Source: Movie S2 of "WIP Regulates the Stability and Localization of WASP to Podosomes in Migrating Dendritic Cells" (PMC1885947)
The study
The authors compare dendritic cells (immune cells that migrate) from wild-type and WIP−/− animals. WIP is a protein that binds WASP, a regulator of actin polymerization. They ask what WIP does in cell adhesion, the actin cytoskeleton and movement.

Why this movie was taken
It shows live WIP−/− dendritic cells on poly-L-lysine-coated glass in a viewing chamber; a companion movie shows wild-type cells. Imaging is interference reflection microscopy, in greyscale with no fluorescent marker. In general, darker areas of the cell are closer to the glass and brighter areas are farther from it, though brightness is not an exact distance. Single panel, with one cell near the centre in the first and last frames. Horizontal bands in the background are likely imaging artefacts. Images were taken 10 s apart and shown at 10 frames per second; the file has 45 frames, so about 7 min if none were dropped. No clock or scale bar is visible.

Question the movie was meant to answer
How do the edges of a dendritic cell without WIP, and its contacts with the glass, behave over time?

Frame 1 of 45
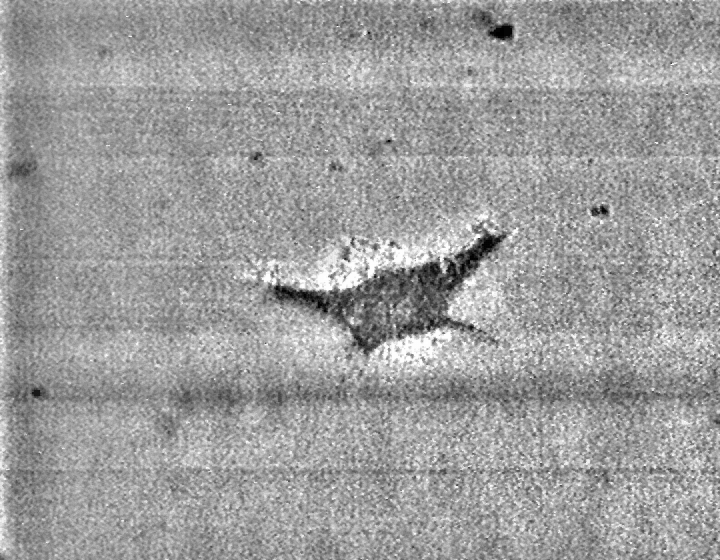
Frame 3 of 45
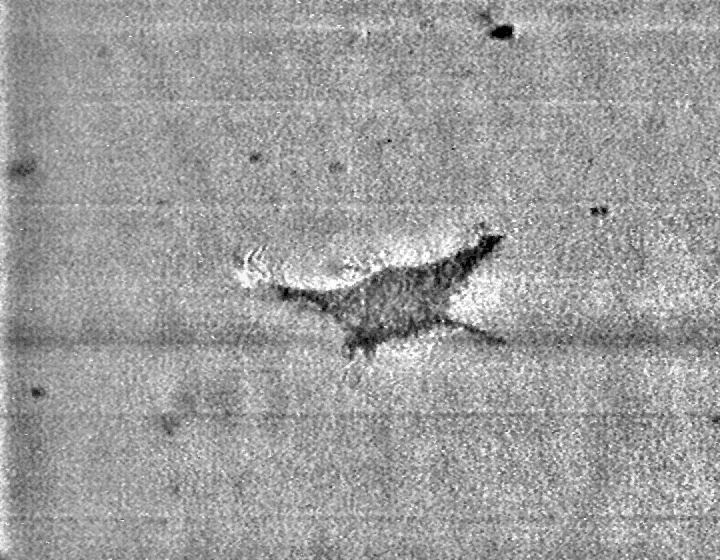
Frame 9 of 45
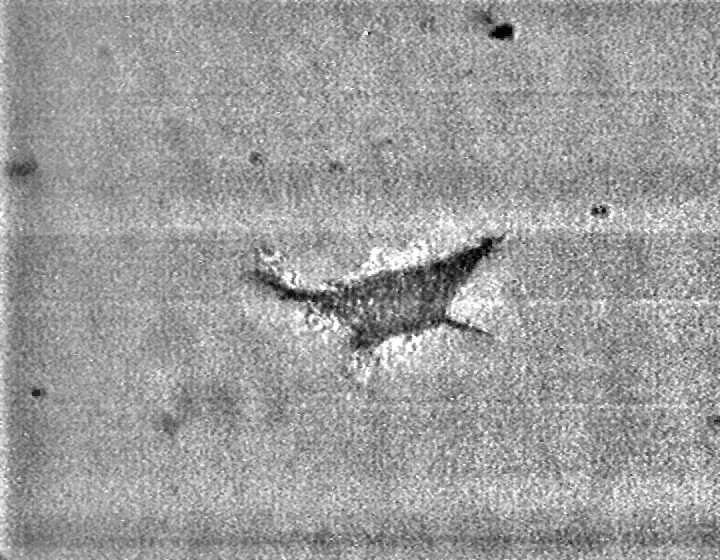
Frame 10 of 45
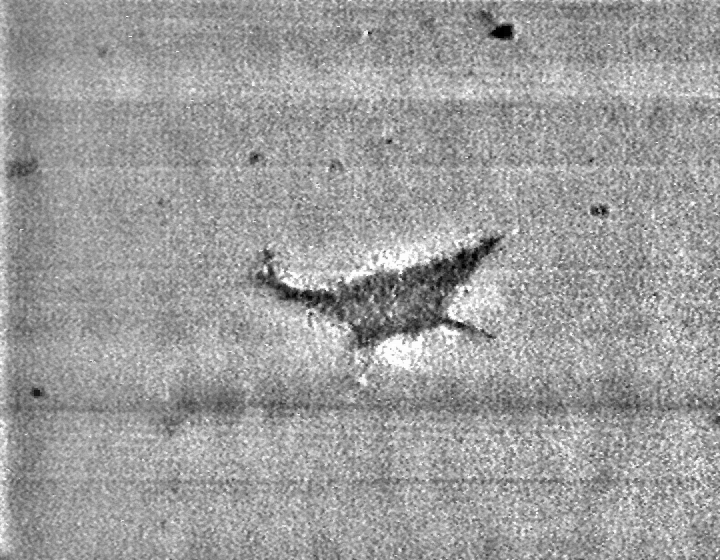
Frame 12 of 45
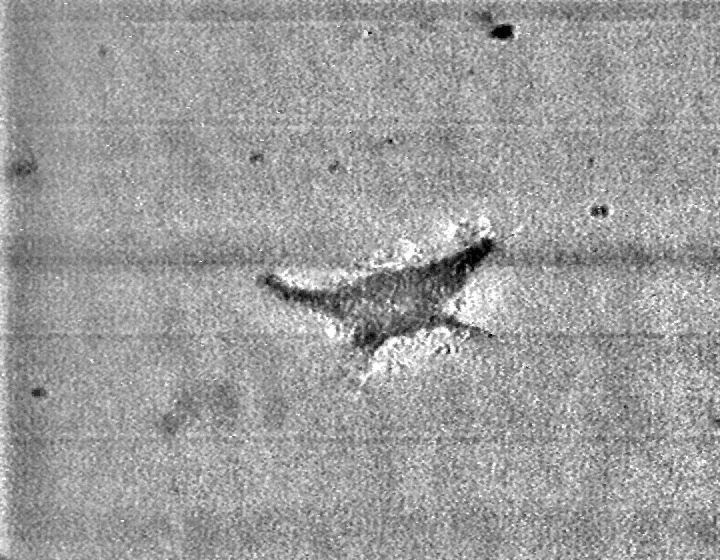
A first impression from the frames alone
Ruffling seems to alternate between the two opposite arm tips over minutes. Seen: the recently extended arm makes a fan and a hook in about frames 3-10 while the opposite tip is fairly quiet in frames 4-11. The opposite tip then carries large speckled ruffles in about frames 12-27 while the first arm mostly creeps back. That ruffling falls away at frame 28, only small patches remain in 29-31, and the first arm launches fans in about 31 and 34-36 and a smaller side ruffle in 40-41. Raised membrane returns to the opposite tip in 42-45. The notes treat these as unrelated local events. Inference: the cell may not lack polarity but may switch its favoured end every few minutes without consolidating it, for example by two sites competing for Rac, actin or membrane. Limits: one cell, about one and a half cycles, some overlap (a hooked ruffle beside the opposite tip in frames 1-2), and other margins ruffle throughout, so chance is a real alternative.

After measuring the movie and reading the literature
Ruffles seem to alternate between two arms
In one seven-minute movie of one immune cell lacking the protein WIP, strong membrane ruffling was seen mostly at one arm tip at a time, but with about one and a half turns this cannot be told from independent bursts at the two tips.

The tests that would settle this cannot be run here: there is one WIP-null cell, seven minutes and no reporter. The claim is therefore about one cell.

This dendritic cell sits on the glass with two long arms, left and upper right. The first reader noticed ruffling that seems to alternate between the tips. The frames bear out the description: fans and a hook at the left early on, speckled ruffles at the right in frames 12-27, fans at the left in 31-36 and 40-43, and raised membrane at the right in 42-45. Debris is still, brightness steady, and no frames repeat. With the bands removed, texture beyond the tips is anticorrelated, r = -0.69, while background stays flat.

That number is soft. Masked circles of different sizes give -0.31 to -0.65, and circles that follow the tips give -0.21 to -0.36, because the left arm moves through a fixed window. Fast fluctuations show no antagonism; the effect rests on five or six slow bursts, an effective sample of about nine. Shifting one trace against the other gives significantly little overlap at one of three thresholds (p 0.02, 0.09, 0.11). Both tips are active in frames 1-2 and 42-45, and subdued in 36-39. Among 134 pairs of places round the cell the tip pair is the most negative, but independent slow traces often give one nearly as negative. Turn-taking is a fair description of this movie, not a demonstrated rule.

The contacts do not support a switching favoured end. Left and right contact lengths are unrelated (r 0.06), and the right contact does not advance while its tip ruffles. Contact grew after two bursts, left 30-35 and right 12-30, as if ruffles had settled onto the glass, but not after the other three of five bursts that could be followed. I therefore withdraw settling as a general feature.

The paper uses this very cell in Figure 2B and D to show edges that protrude and collapse without net progress. Its kymograph line misses both tips. Figures 1, 3 and 4 and Figure S1 do not compare the ends over time, nor do the text and methods passages read. The wild-type movie has one front and is no test.

Out-of-phase opposite ends are known in melanoma and modelled as competition for Rac and Rho (PMC5436877); randomly triggered lamellipodia explain independent bursts as well (PMC3914813). I favour independent bursts (about 60%) over competition (about 25%). Recordings of 30 min or more in many cells would decide.

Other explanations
1. True competition between ends (shared Rac, actin, membrane or tension). About 25%. For: strongest negative correlation is between opposite tips; left contact withdraws about 20 px in frames 9-25 while the right tip ruffles. Against: both active in 1-2 and 42-45, both subdued in 36-39; contact lengths unrelated (r 0.06); right contact does not advance during its own burst; p 0.09-0.11 at two thresholds. No reporter, so Rac, actin or membrane cannot be separated.
2. Window and geometry effect: the left arm moves in and out of a fixed window and settled dark membrane is masked out. About 15% as the whole explanation, and surely part of the size of r. For: tip-following r is only -0.21 to -0.36. Against: the quiet left tip in 12-28 is plain by eye.
3. Bands, drift, focus or display scaling. Below 2%.

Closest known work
Nearest, PMC5436877 (opened): models melanoma cells in which two lamellipodia at opposite ends oscillate out of phase, compete for Rac and Rho, or behave randomly. Same: two opposite ends taking turns, and random dynamics as a named alternative. Differs: classified cells, PI3K hot spots, fibronectin posts; here one WIP-null dendritic cell without marker. Left as new: only a possible instance in a WIP-null dendritic cell.
PMC3914813 (opened): transient lamellipodia from random excitable nucleation, lasting about 30 s to many minutes; fits independent bursts; no two-tip comparison in the passages read.
PMC3737202 (opened): WIP loss lowers directional persistence in B cells and fibroblasts; no alternation in the passages read.
Search results only, not opened: PMC3037472 (WASP in myeloid polarity), PMC7153896 (repolarisation to the opposite end on microlanes), PMC4900667 (membrane tension and secondary fronts), PMC11259211 (Cdc42 cycles at yeast ends).

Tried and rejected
Competition as an established cause: unproven. Alternating contact lengths: not found, r 0.06. Frame-to-frame antagonism: not found. 'Each burst ends by settling onto the glass': withdrawn from the first draft, since only 2 of 5 evaluable bursts were followed by contact growth. In the overlap test of a check, new contact lay on previously bright pixels at 87, 63 and 91% (chance 81, 46, 24%), so the right arm adds almost nothing and the 91% case grew during its burst. Wild-type front/rear as control: one front only, values after frame 25 corrupted by the border. Lag analysis: confounded by the body mask.

